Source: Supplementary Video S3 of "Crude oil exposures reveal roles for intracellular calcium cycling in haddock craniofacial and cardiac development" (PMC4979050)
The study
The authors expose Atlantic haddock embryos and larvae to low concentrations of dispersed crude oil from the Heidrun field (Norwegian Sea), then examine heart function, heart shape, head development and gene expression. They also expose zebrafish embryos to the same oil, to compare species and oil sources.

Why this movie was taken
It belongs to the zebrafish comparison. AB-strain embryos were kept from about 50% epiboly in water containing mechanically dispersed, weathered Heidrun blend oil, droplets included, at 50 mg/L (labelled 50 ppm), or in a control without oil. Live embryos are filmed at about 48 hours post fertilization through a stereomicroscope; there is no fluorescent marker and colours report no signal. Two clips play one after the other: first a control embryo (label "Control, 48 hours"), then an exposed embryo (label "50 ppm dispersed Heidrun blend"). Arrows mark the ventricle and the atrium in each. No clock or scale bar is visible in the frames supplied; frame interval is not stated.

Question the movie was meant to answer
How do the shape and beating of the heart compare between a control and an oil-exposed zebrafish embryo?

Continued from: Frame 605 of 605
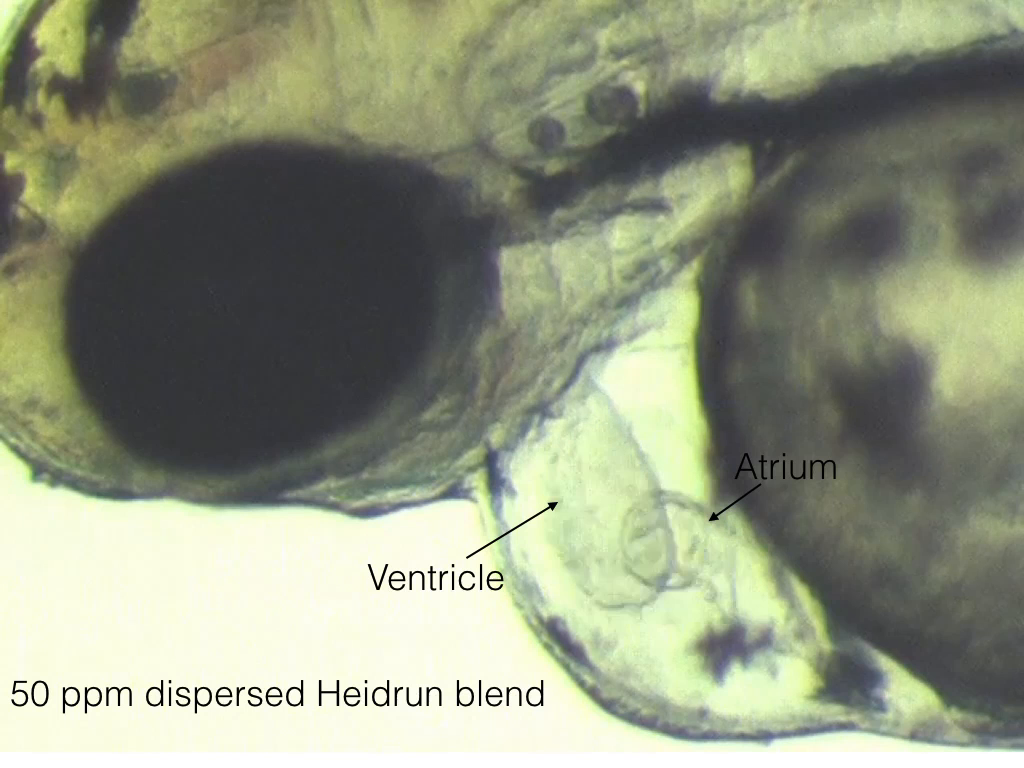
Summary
The embryonic zebrafish heart is a two-chambered pump: the atrium takes in venous blood from the yolk and fills the ventricle, which ejects toward the gill arches. Conduction delay in the atrioventricular canal normally separates the two contractions, and each relaxation requires calcium removal and membrane repolarization. Times are frame numbers because the interval is unknown.

In the control (frames 1–301), blood cells pass from atrium to junction to ventricle once per beat, about every 8.4 frames, and the atrium refills while the ventricle ejects. The chambers overlap closely within a slim pericardial cavity.

In the oil-exposed embryo (frames 303–605), pericardial oedema is already present and stays unchanged. The heart spans the swollen cavity, with most of the atrium behind the ventricle. The beat recurs about every 9.0 frames: the ventricle is narrow with the atrium wide (303, 455), widens as the atrium contracts (605), is broadest when the atrium has collapsed (531), then narrows again. Almost no blood tint accompanies this. Neither heart skips a beat or visibly declines.

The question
The movie answers the question for these two embryos. For shape, the control heart is compact and closely looped (1, 153), whereas the exposed heart is extended across an oedematous cavity and looks incompletely looped, with limited chamber overlap (303, 455, 605). For beating, both hearts keep a regular rhythm with one ventricular contraction per atrial contraction. The exposed cycle is about 7% longer, if both clips share a frame rate, too little to interpret from one embryo each. The exposed ventricle shortens by roughly an eighth of its length and a fifth of its width, a modest stroke, and its chambers lack visible blood cells, so impaired filling or contractility fits better than disturbed rhythm. The control's chamber walls are too indistinct for the same measurement, so the size of any loss is unknown. Absolute rate, ejection and backflow cannot be judged, nor whether weak pumping caused the oedema.

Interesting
1. The exposed heart fills and empties with almost no blood cells (303–605). Red cells may be scarce, or pooled outside the heart; in zebrafish exposed to another weathered crude oil, they pooled in the yolk sac when forward flow failed [PMC1315066]. I am fairly sure of the absence, unsure of its cause. Haemoglobin staining and gata1 reporter fish, with flow tracking in the tail, would separate these.

2. The exposed atrium's yolk-side end stays anchored while its junction end moves, and its lower wall pulls straight as it empties. Oedema may tether and stretch the inflow, limiting filling, or the inflow may have formed abnormally. Confidence is moderate. Draining the pericardial fluid and refilming the same heart, plus imaging a myocardial reporter before oedema appears, would test this.

3. The exposed eye looks smaller than the control's, although otolith spacing is similar. Eye growth may be reduced, directly by oil or through poor circulation. Confidence is low, because the control eye runs past the frame and tilt and magnification could differ. Calibrated eye measurements in many embryos, compared with unexposed embryos lacking heartbeat (tnnt2a knockdown), would help separate direct from circulatory effects.

